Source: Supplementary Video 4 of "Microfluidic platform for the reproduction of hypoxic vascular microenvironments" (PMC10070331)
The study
The authors build a microfluidic device that controls oxygen and medium flow together, and use it to film a confluent monolayer of human umbilical vein endothelial cells (HUVECs) at normal or low oxygen, with or without flow.

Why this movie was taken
It is one of four movies, one per condition. By file order this should be low oxygen with flow (3% O2 gas supplied, about 4% measured in the channel; medium at 100 µl/min, shear stress 0.72 Pa); no label in the frames confirms it. Phase contrast, no fluorescent marker, single view. The cells are on the glass floor of a 500 µm wide media channel. In the device, a collagen gel channel supported by PDMS pillars lies beside the media channel, and a gas channel lies on its other side behind a 150 µm PDMS wall. Flow runs along the channel; its direction is not marked in the frames. Images were taken every 10 min for 6 h, but the supplement says the movies cover 5 h; there are 37 frames and no clock. Scale bar 100 µm.

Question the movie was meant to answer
How do cells in the monolayer move over several hours under combined low oxygen and flow, and does their speed or direction change with time?

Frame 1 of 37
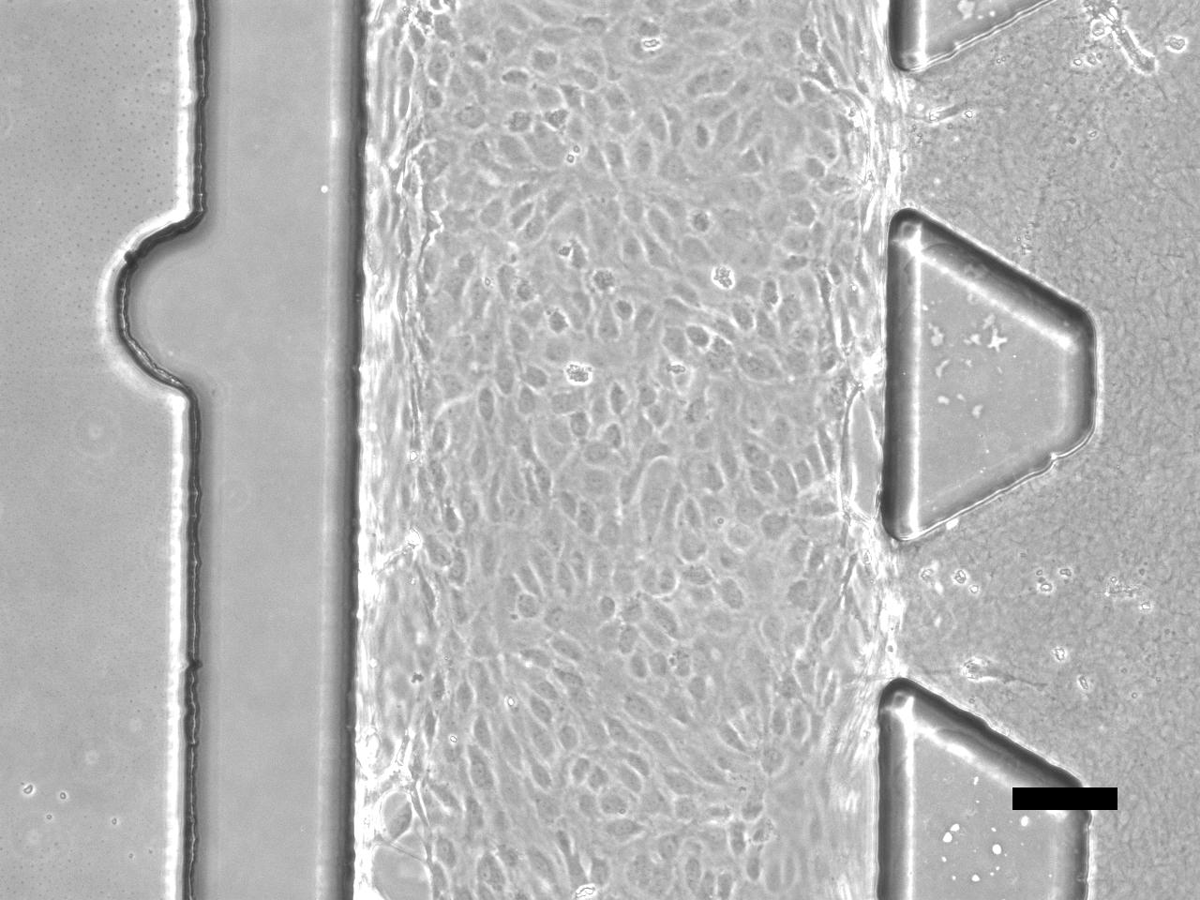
Human umbilical vein endothelial cells line the floor of this channel as a sheet one cell thick, as they line a vessel. VE-cadherin junctions couple the cells, so each can move only by exchanging places with its neighbours or by pulling them along. Actin-driven protrusion and integrin adhesions to the coated floor supply the traction. Endothelium senses shear through junctional and surface mechanosensors; in other work HUVECs take about 12 h of laminar flow to elongate and longer to align (PMC3689914). Low oxygen stabilises HIF-1α, and in static HUVEC sheets moderate hypoxia (4% O2) raised migration speed, with VE-cadherin internalisation loosening junctions (PMC8475594). Oxygen crosses the thin PDMS wall from the gas channel, and collagen between the pillars stands in for surrounding tissue. The experiment asks how fast, and which way, the cells migrate when both cues, presumably, act together.

At the start the sheet is confluent in mid-channel, where cells are short, oval to polygonal and at most weakly biased along the channel, so flow alignment is not established. Cells along both side walls are slender and parallel to the channel, probably guided by the wall itself. The sheet is not fully attached at its sides: a smooth lens-shaped space about 140 µm long lies beside the complete gel-side pillar, and two smaller ones lie at the lower end of the gas-channel wall. A few rounded, granular cells on the sheet are probably dying or detaching. Thin processes and scattered cells at the gel openings suggest some invasion of collagen. A single frame cannot show movement.

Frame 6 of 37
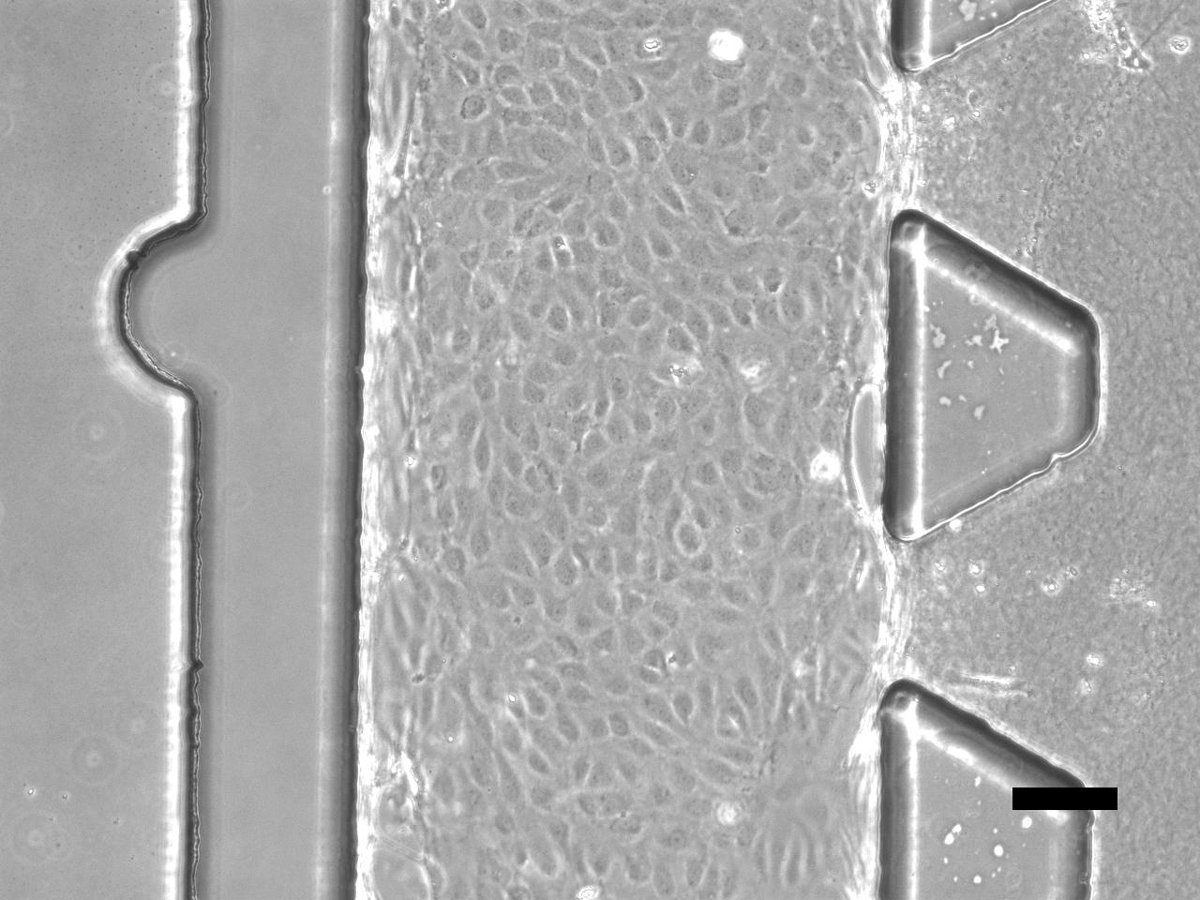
Over the first 50 min the endothelium remodels without opening: cells shift and change shape against their neighbours while the mid-channel sheet stays confluent. Junctions are probably remodelled piecemeal, so traction moves cells without breaking the barrier. Mid-channel cells that were slender and oblique now look shorter and more rounded or polygonal, the opposite of early flow alignment. The strongest change comes in the first ten minutes, possibly adjustment to the new flow or oxygen, though a focus change or thermal settling could contribute.

Beneath the local exchanges the sheet creeps as a whole: small groups of cells move at about 8 µm/h, and most of them share a slow drift of about 4 µm/h along the channel, toward its upper end. A coupled sheet would share motion this way, but with the flow direction unmarked it cannot be called upstream or downstream.

Along the side walls, loose slender cells now form a flatter, more even band, perhaps pressed down by shear. Some rounded granular cells have gone, consistent with weakly attached cells washing away, while others stay put. New bright round cells sit above the sheet and hold position against the flow, so they are tethered; whether extruded locally or caught from upstream is unclear. Processes at the gel openings change, but no steady invasion is evident.

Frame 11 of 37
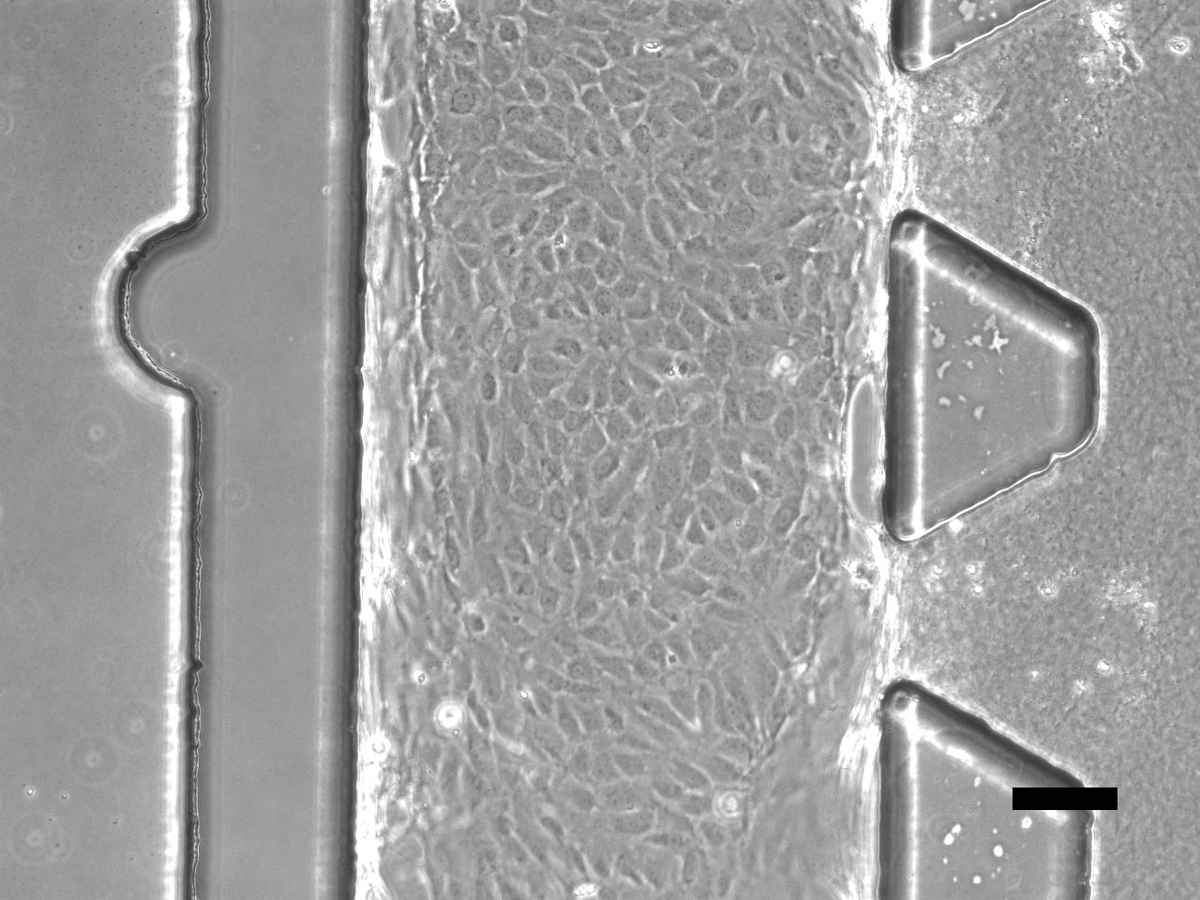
The sheet keeps exchanging and reshaping neighbours over the next 50 min, and still drifts as a whole toward the upper end of the channel at about 4 µm/h, although local movement eases to about 6 µm/h. No common alignment develops. Cell borders look more angular, so the rounding noted earlier was temporary or partly focus; their extra sharpness is mostly rising image contrast, which fixed features of the device share, so it says little about junction tension.

The clearer change is at the sides. A beaded boundary gradually forms between the mid-channel cells and the cells along each wall, and beside the lower gel-side pillar a smooth zone grows, with elongated cells fanning toward it. Cells were in focus over part of this zone at the start, and faint, blurred slender cells remain visible in it, so it is probably covered by a flat or tilted part of the sheet rather than bare floor.

Some bright round cells vanish within one or two frames, probably washed off, while another appears above the sheet and stays. The bright processes at the lower gel opening disappear within about 20 min, which argues against steady invasion there.

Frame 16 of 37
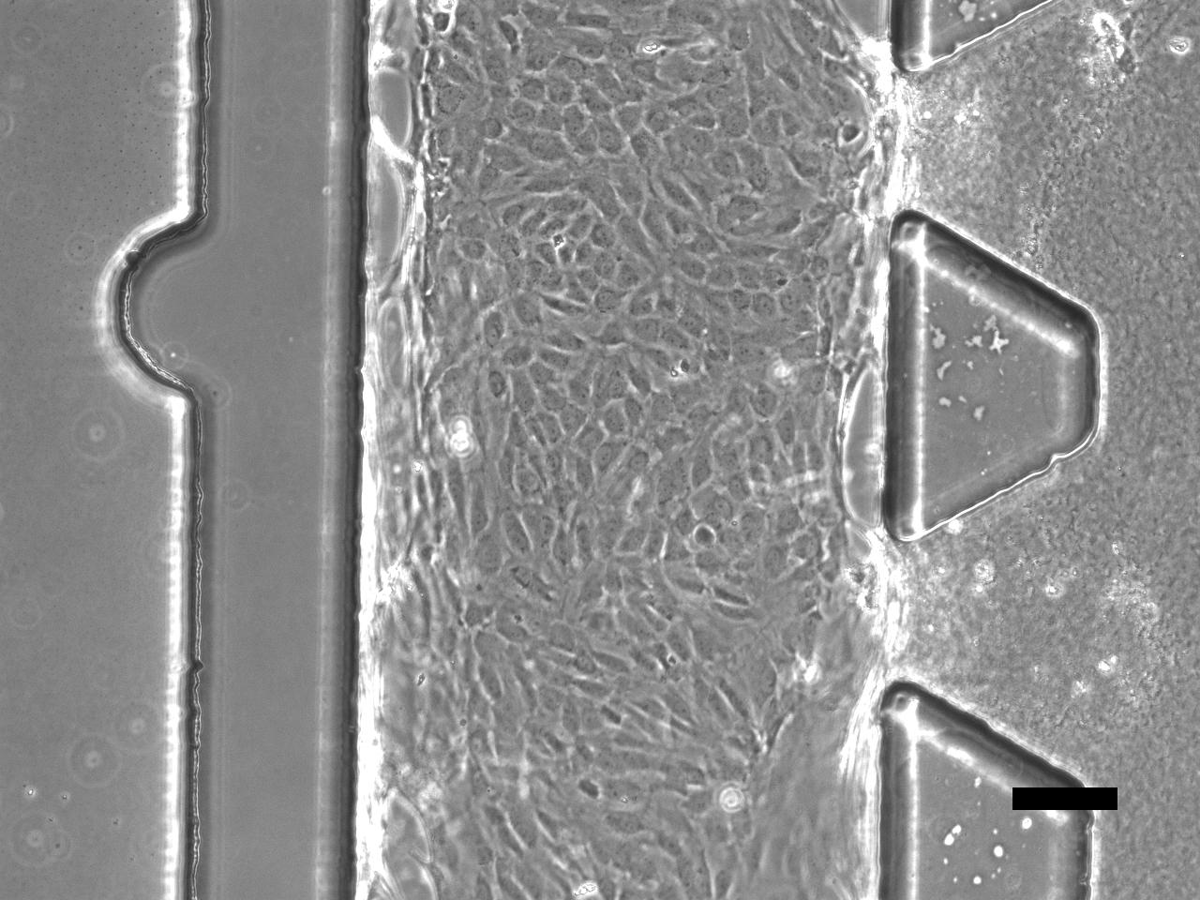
The endothelium now appears to be coming away from its side attachments. Along the gas-channel wall, lens-shaped spaces open one after another: one near the top jumps to about 100 µm long in the first 10 min, a narrow one forms about 40 min into the interval, and a larger one opens between them within the last 10 min. Their smooth interiors and curved, bright rims suit a contractile sheet that stays anchored at a few points and bows away from the wall between them, probably under actomyosin tension, though lifted, very thin cells could look similar. The older space beside the complete gel-side pillar persists, so opening is not confined to the gas-channel side.

Mid-channel, the sheet remains closed and cells keep reshaping, but it is slowing: local movement is down to about 5 µm/h and the shared drift toward the upper end to about 2 µm/h. Lower cells become slender and lie obliquely across the channel, more like stretching between edges than flow alignment.

A round cell brightens in place near that wall over 20 min, suggesting local extrusion, or perhaps attachment from upstream.

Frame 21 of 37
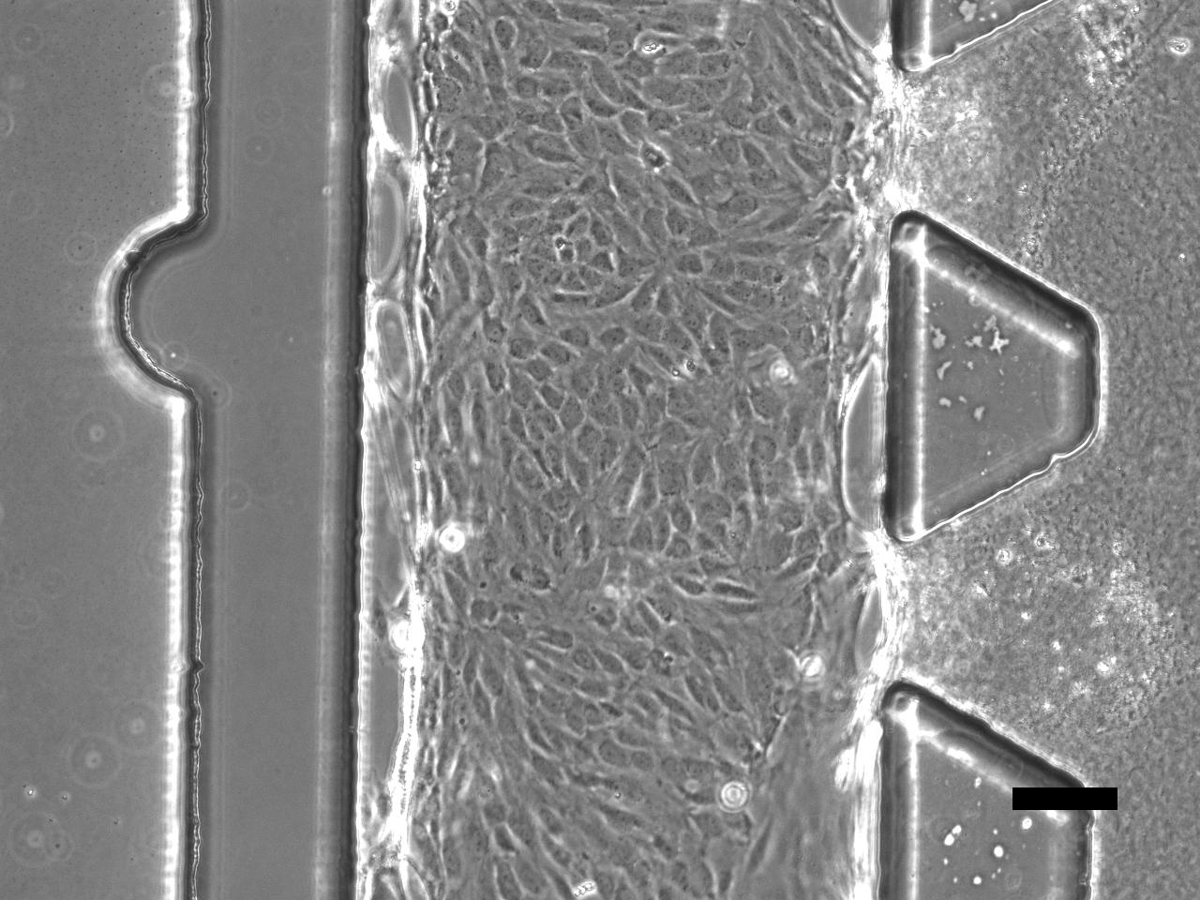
The endothelium's side attachment along the lower gas-channel wall gives way, and quickly: the band of cells there is still against the wall for the first 10 min, then within the next 10 min two smooth spaces open behind it, divided by a strand that still reaches the wall. Together they span about 250 µm at once and nearly 300 µm 20 min later, as the lower one lengthens. Oblique strands still cross the upper end. The freed edge bunches into a thick bright cord that afterwards barely moves. A sudden peel followed by a pause suggests stored actomyosin tension released when adhesions fail, then held, at least for now, by the remaining anchors; flow may help lift the edge. The older spaces along this wall persist, so detachment now affects most of its visible length.

Mid-channel cells stay joined but lose their cobblestone shape. They become slender and angular, and some converge radially on small foci, one in the upper sheet and one near the gas-channel side, probably local contraction centres. Lower cells remain oblique, so this is still not flow alignment. The shared drift toward the upper end continues at about 2 µm/h, with no visible jump when the edge peels, so the release is absorbed near the wall.

The round cell that brightened earlier is gone within 10 min, so its attachment was weak.

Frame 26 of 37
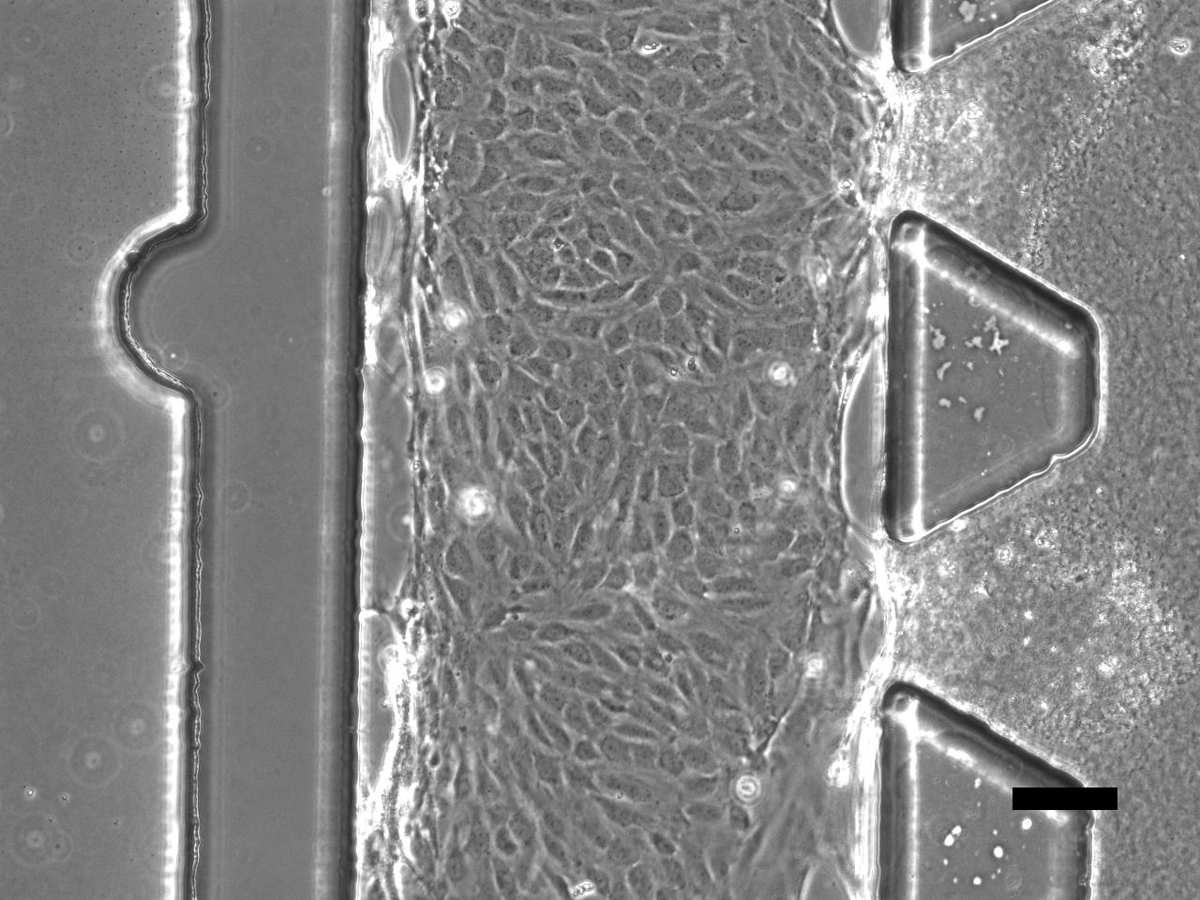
The endothelium loses another set of anchors along the gas-channel wall. For about 20 min, oblique strands still bridge the middle stretch. Within the next 10 min they let go, leaving one smooth space about 220 µm long; the small lens above it stays separate behind a thin remaining strand. This second abrupt release supports tension building until adhesions fail. Higher on the same wall the opposite happens: the large lens that opened earlier is gradually crossed by streaked, slender cells until little smooth space is left. Peeling and re-covering therefore run side by side. Near the lower end, the thick cord frays and clumps and some of it lies closer to the wall, so its balance was temporary.

Several round cells appear around the time of the peel, including one at the retracted edge. Some probably rounded up after losing adhesion, though capture from upstream is possible. One older round cell shifts about 40 µm from the wall-side edge onto the sheet, quickly and then slowly, perhaps dragged on a tether.

Mid-channel, the sheet stays closed and still drifts toward the upper end at about 2 µm/h. The upper radial focus largely dissolves and cells there look more polygonal again, so that convergence was transient; the one near the gas-channel side persists. There is still no flow alignment.

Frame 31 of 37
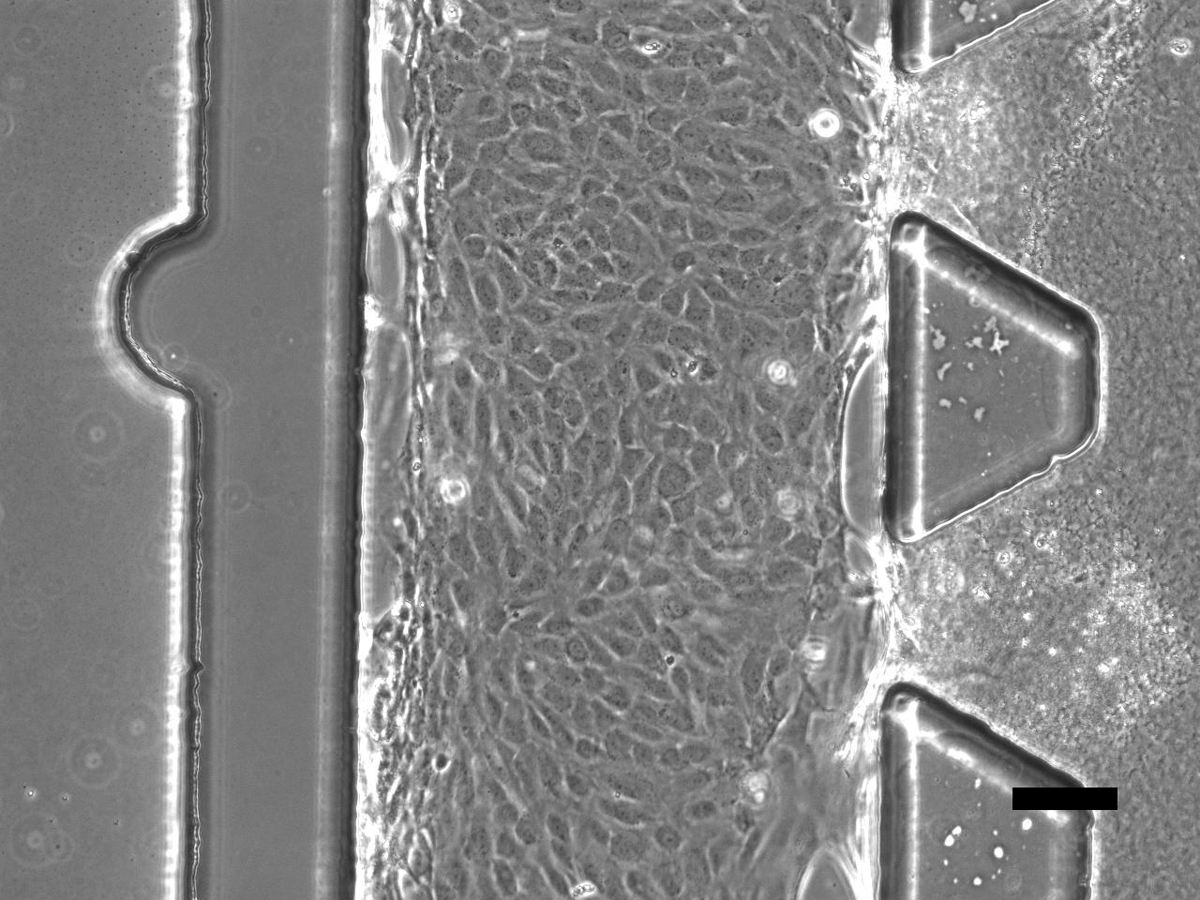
The endothelium is beginning to reclaim part of the wall it had lost. Along the lower gas-channel side, the thick bright cord breaks up over about 50 min into separate granular cells, and the space behind it fills gradually until cells reach the wall again. This slow, cell-by-cell closure contrasts with the abrupt peels. It fits freed cells relaxing and spreading on fresh adhesions, though collapse of the loosened cord against the wall could look similar.

Re-attachment does not always hold. The upper lens that streaked cells had crossed stays covered for about 40 min, then reopens within the last 10 min as a smooth space about 100 µm long, so those new adhesions probably failed under renewed pull. Just above it, granular cells start to crowd into the uppermost lens. The long middle space merges with its small neighbour and stays open, with faint streaks that may be thin spreading cells, and a lens-shaped space becomes evident beside the lower gel-side pillar. Round cells on the retracted edge come and go within 10 to 30 min, one apparently slipping about 30 µm along the edge first, so they hold weakly; one on the upper sheet near the gel side has stayed since it appeared.

Mid-channel, the oblique lower cells become shorter and more polygonal, perhaps as pull from the edges eases. The focus near the gas-channel side persists. The shared drift has faded to about 1 µm/h, with no flow alignment.

